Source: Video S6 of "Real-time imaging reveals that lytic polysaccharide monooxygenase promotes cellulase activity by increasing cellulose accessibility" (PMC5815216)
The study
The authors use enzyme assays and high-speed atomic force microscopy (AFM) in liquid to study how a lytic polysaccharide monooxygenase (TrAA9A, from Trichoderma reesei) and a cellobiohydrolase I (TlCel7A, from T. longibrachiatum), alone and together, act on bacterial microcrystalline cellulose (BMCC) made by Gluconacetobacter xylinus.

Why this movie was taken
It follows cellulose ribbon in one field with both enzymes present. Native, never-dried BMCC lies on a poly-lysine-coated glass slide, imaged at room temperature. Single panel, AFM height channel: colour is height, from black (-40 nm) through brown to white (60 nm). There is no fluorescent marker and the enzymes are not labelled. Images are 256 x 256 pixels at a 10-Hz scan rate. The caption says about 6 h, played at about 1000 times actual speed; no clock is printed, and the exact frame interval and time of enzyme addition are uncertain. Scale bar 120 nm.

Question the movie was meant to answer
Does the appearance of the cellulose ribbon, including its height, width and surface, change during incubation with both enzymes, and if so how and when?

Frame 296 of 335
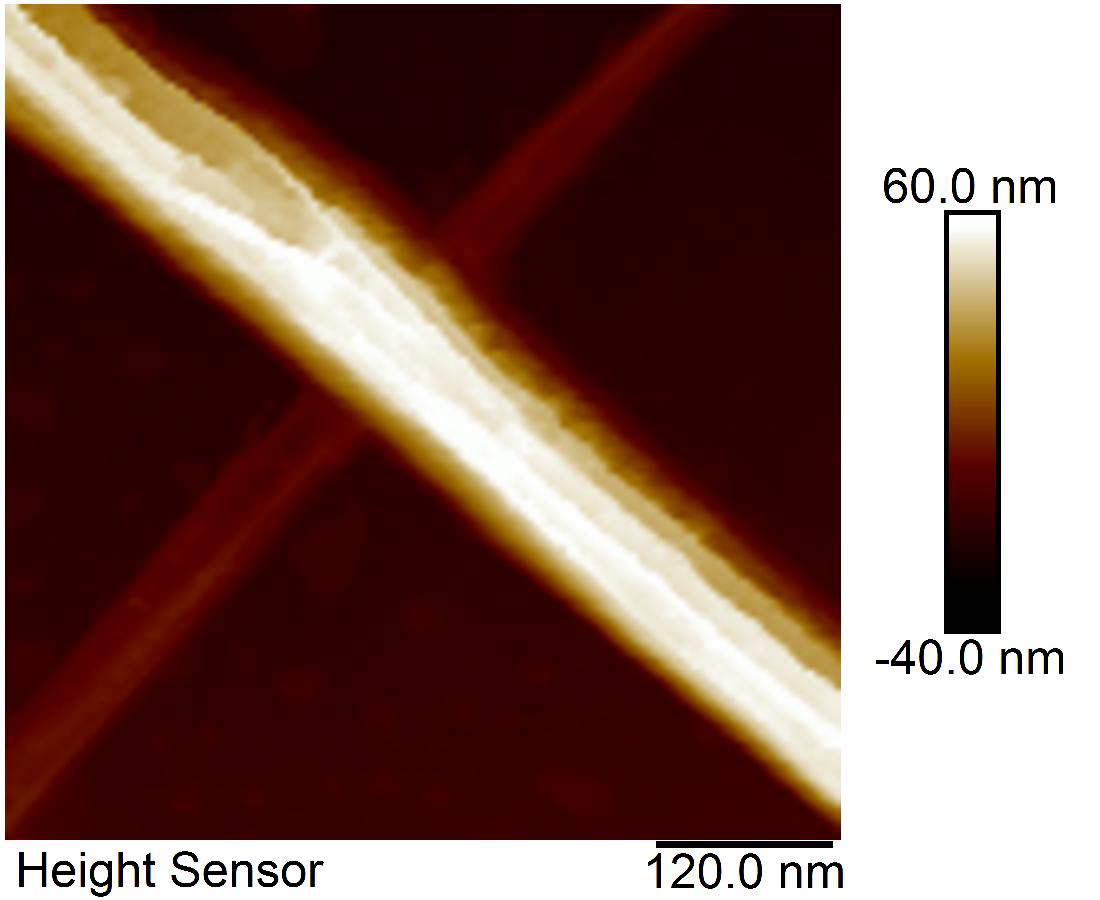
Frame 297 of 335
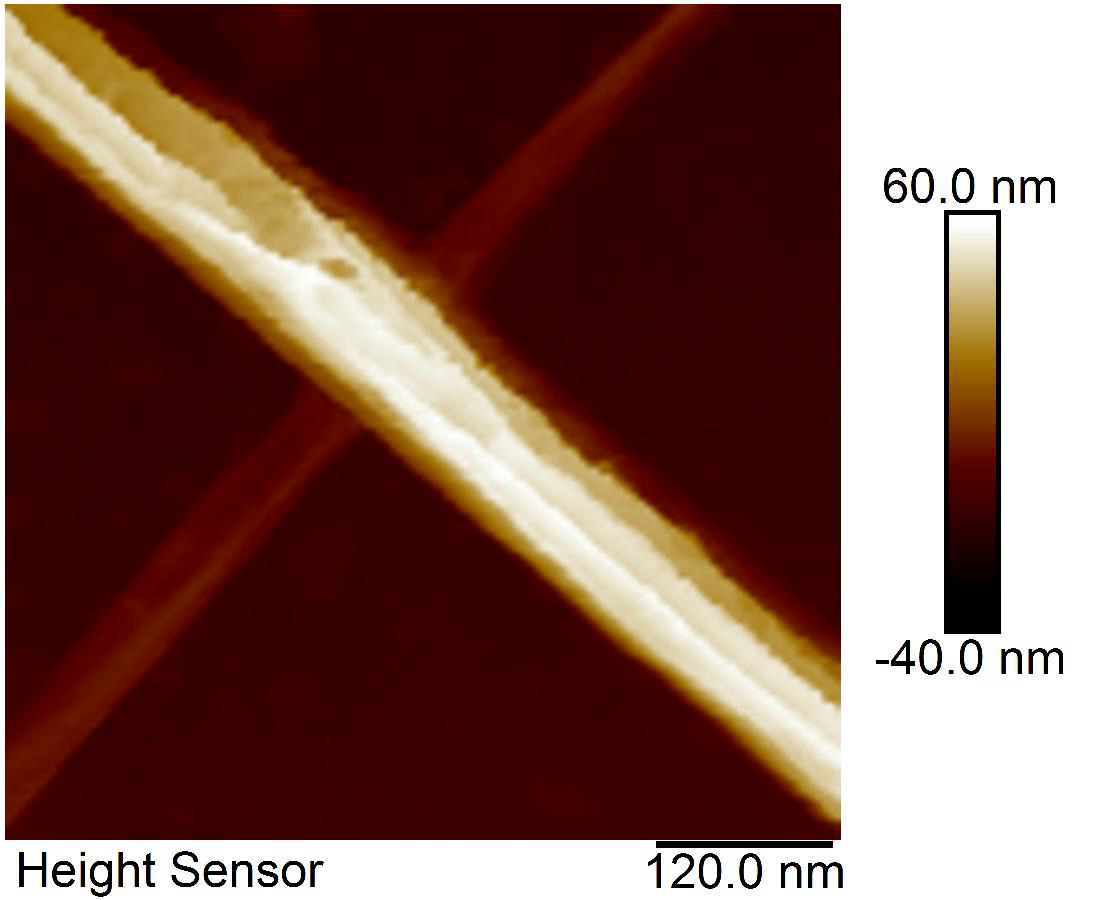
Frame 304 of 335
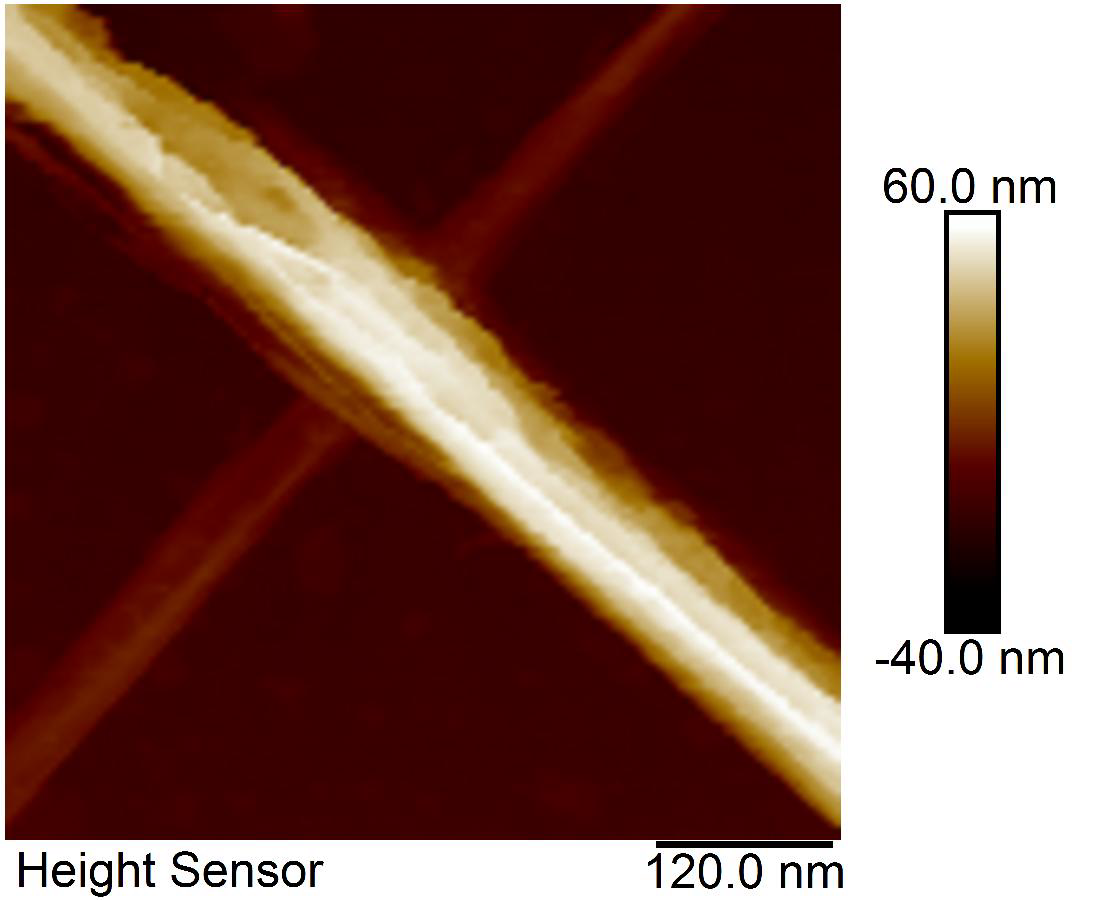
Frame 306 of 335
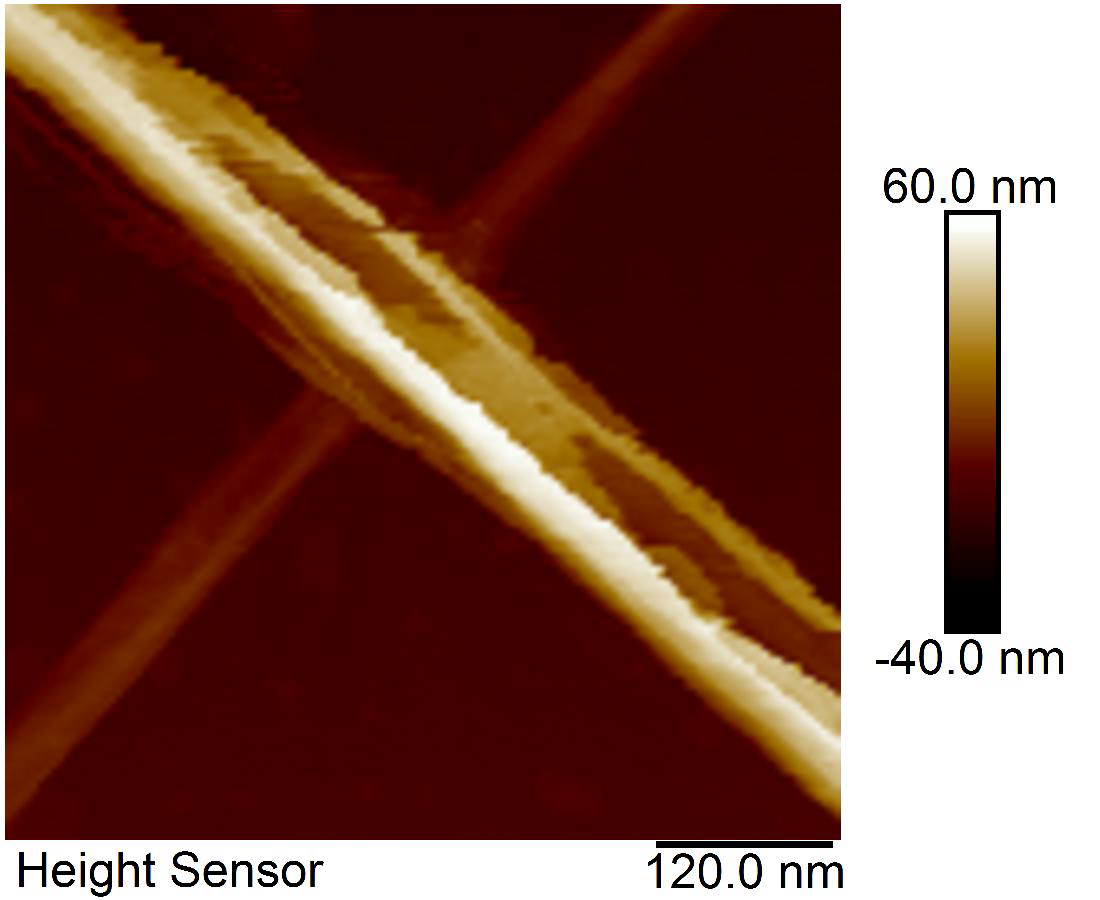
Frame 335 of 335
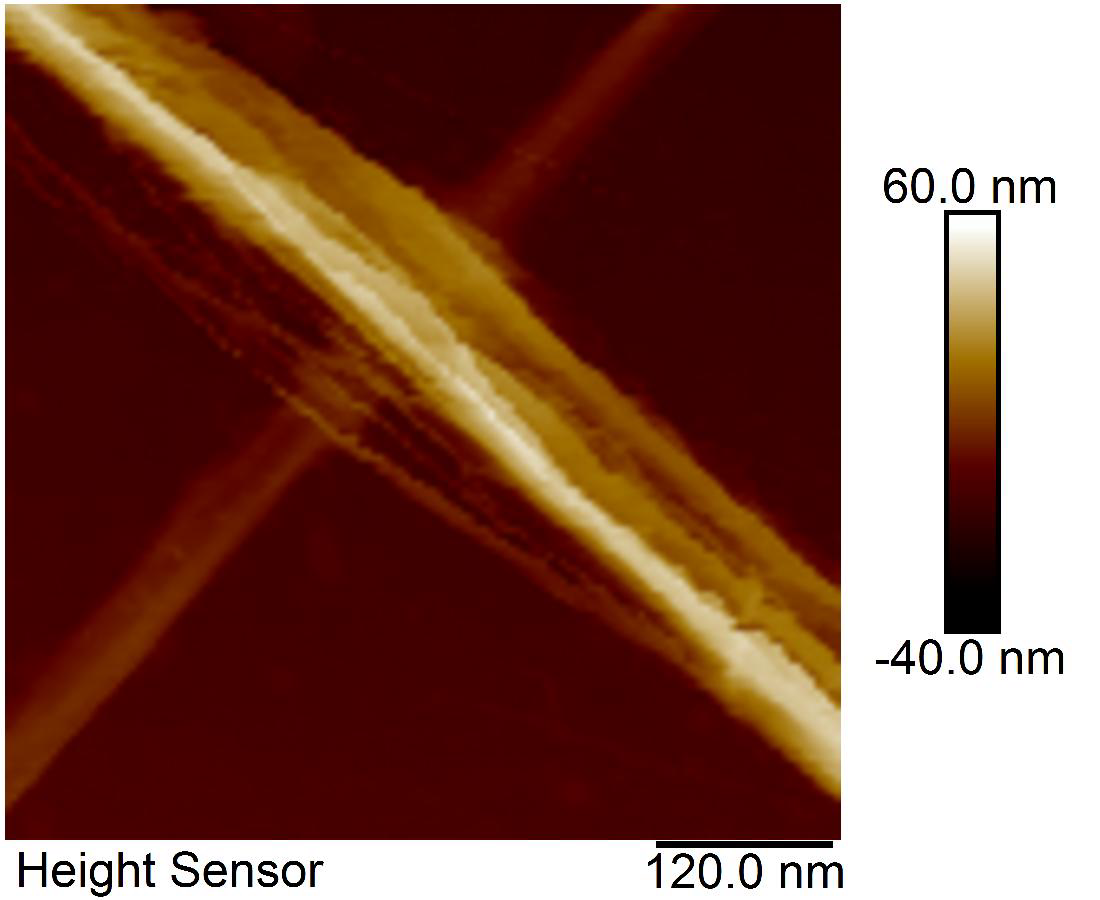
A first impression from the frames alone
Threshold-like failure: hours of slow surface erosion, then fraying and lengthwise splitting within a few scans. Frames: the ribbon loses width and crest slowly up to frame 296. It then frays along one flank by frame 304 and by frame 306 is split into a narrow high ridge, a low shelf and an outer strand. Knowledge: a processive cellobiohydrolase removes chains one at a time, which is too slow to lower so much of a bundle in one scan. Inference: the cohesion between microfibrils may have fallen silently under hidden oxidative cuts until it crossed a mechanical threshold, so visible erosion would be a poor gauge of how weakened a ribbon is. The tip change or recording gap at frame 297, just before failure, is a serious confound.

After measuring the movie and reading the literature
Ribbon splits within one scan, cause untested
In one movie of one cellulose ribbon exposed to two enzymes, the ribbon split lengthwise part-way through a single microscope scan, but the imaging itself had changed eight scans earlier, so the movie cannot say whether the ribbon failed on its own or was pulled apart by the probe.

The cause of this split is untested: the movie has no force record, no enzyme-free or single-enzyme equivalent and no retrace images, and the one tip-drag measure I could run was negative. What follows concerns one event in one ribbon.

Cellulose ribbons are bundles of fine fibrils. An oxidising enzyme (LPMO) can cut chains in them, while a cellobiohydrolase strips chains from their ends. The reader asked whether a ribbon weakens unseen and then fails suddenly.

The sudden split is real. In frame 304 the ribbon is one body; by 305-306 it is a ridge, a trough and an outer strand. In 305 the upper quarter is nearly unchanged and everything below differs; in 306 the upper part catches up. The simplest inference is one reorganisation during a top-down scan, starting within about a second. Profile area fell 6% and 15% at two valid positions, so most material moved rather than vanished, though some was lost or hidden from the tip. Digestion chain by chain would not do this.

The 'slow erosion' is partly wrong. The local crest rises early and holds within 1-2 nm until 296; a whole-ribbon measure falls 4 nm, on a drifting reference. Width is lost, partly in one-scan steps. The biggest step is at 297, where the unsplit crossing ribbon narrows by 4-6 nm at three of three places. That is an imaging change. A sharper tip explains the narrowing; falling thin-ribbon height at two places and lower speckle fit it less well, so force or a restart may contribute. Fraying becomes visible in the next scans, perhaps only because imaging changed, and the split follows eight scans later.

My leading reading, at about even odds, is an enzyme-loosened ribbon parted under the scanning tip. Spontaneous failure remains possible. Earlier imaging steps without splitting suggest that an imaging change alone is not enough. None of three TrAA9A-only movies viewed shows such a split, but they cannot isolate the cause.

The paper reports the disintegration between 106 and 149 min and plots it in Fig. 5b. It does not report the one-scan timing or the discontinuity, which may contribute to the plotted 128-min dip; my clock is inferred and one figure panel disagrees with it.

The idea is in print. LPMO-loosened fibrils moved by an AFM tip are the nearest case (PMC5638905), and hidden weakening revealed by mechanical action is known in bulk pulp (PMC5223172). What remains is scan-level timing of one confounded event, and a caution that curves from this movie should not be read across frame 297.

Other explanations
(1) Spontaneous threshold failure, 297 coincidental: about 25-30%. FOR: mid-frame onset; long unsplit period; source says TlCel7A alone gives no separation and TrAA9A alone is slower. AGAINST: timing after 297; local crest goes on falling from 68 to about 55 nm by 316, so collapse is not wholly one-step (though the whole-ribbon crest levels at 63 nm by about 306-310); one event.
(2) Pure tip damage, no enzyme needed: about 12%. FOR: no enzyme-free long scan exists. AGAINST: 304 scans without a split; Fig. 4 shows splitting after 24 h with TrAA9A, though whether that sample was scanned continuously is not stated.
(3) Splice or gap creates the split: about 3%. A gap at 297 is possible (4.3 nm x-shift), but 305 is a partial-frame change with its upper rows nearly continuous.
(4) Fast enzymatic removal: about 3%. AGAINST: about one second; 85-94% of the profile area remains at two positions. FOR: some area is lost, and whole-image volume falls 0.586->0.463 (-21%) over 304->306, though that is contaminated by a 3-nm background rise.
Remainder: unresolved mixtures.

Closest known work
NEAREST: PMC5638905 (opened passages). Real-time AFM with LPMO; fibrillation of about 10-20% of nanocrystals only after extended incubation, loosened fibrils shown by trace/retrace to be moved by the tip. Same: delayed loosening, tip-movable fibrils. Left as new: a large ribbon with two enzymes, separation timed within one scan, one event, cause untested.
PMC5815216 (source, opened): same ribbon and disintegration at about 21-min steps; lacks scan-level timing and the imaging change.
PMC5223172 (opened): LPMO-treated pulp looks unchanged, then delaminates after mechanical dispersion; says LPMO weakens fibre cohesion. Same hidden-weakening idea, bulk, LPMO only.
PMC8576811 (opened): bacterial cellulose; cellulosome removes volume in steps and frays fibres, free cellulases thin them; an unstable top fibre is 'torn away' in one movie. Different enzymes.
PMC13010264 (opened): stiffness mapping of bacterial cellulose; remaining material gets stiffer as layers peel, which speaks against assuming simple softening.
PMC4828794 (opened): CBH I peeling at cracks over 500 min; no sudden ribbon split in passages read.

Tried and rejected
Splice as cause of the split: rejected by row analysis. Repeated frames: none. Saturation: at most 0.8% of pixels above 58 nm in the ten frames checked. Whole-image volume: -21% over 304->306, set aside because the background rises 3 nm, but it counts against 'little loss'. Leftmost profile from 306: invalid (border), so its area is withdrawn. Row/column roughness: negative for tip drag, unvalidated. Thin-ribbon ruler: also exposed to enzyme, so not a perfectly inert reference, though a one-scan narrowing at three places is hard to explain by enzyme. Fig. 5 panels were matched to frames by eye only. Video S1 and S2 (about 10 min, TrAA9A) not opened.
Corrected from first version: area losses now 6% and 15% at two valid positions; thin-ribbon height loss at 2 of 3 places, speckle falls and conflicting crest measures are now reported; probability of the leading explanation lowered from 60% to 50%.

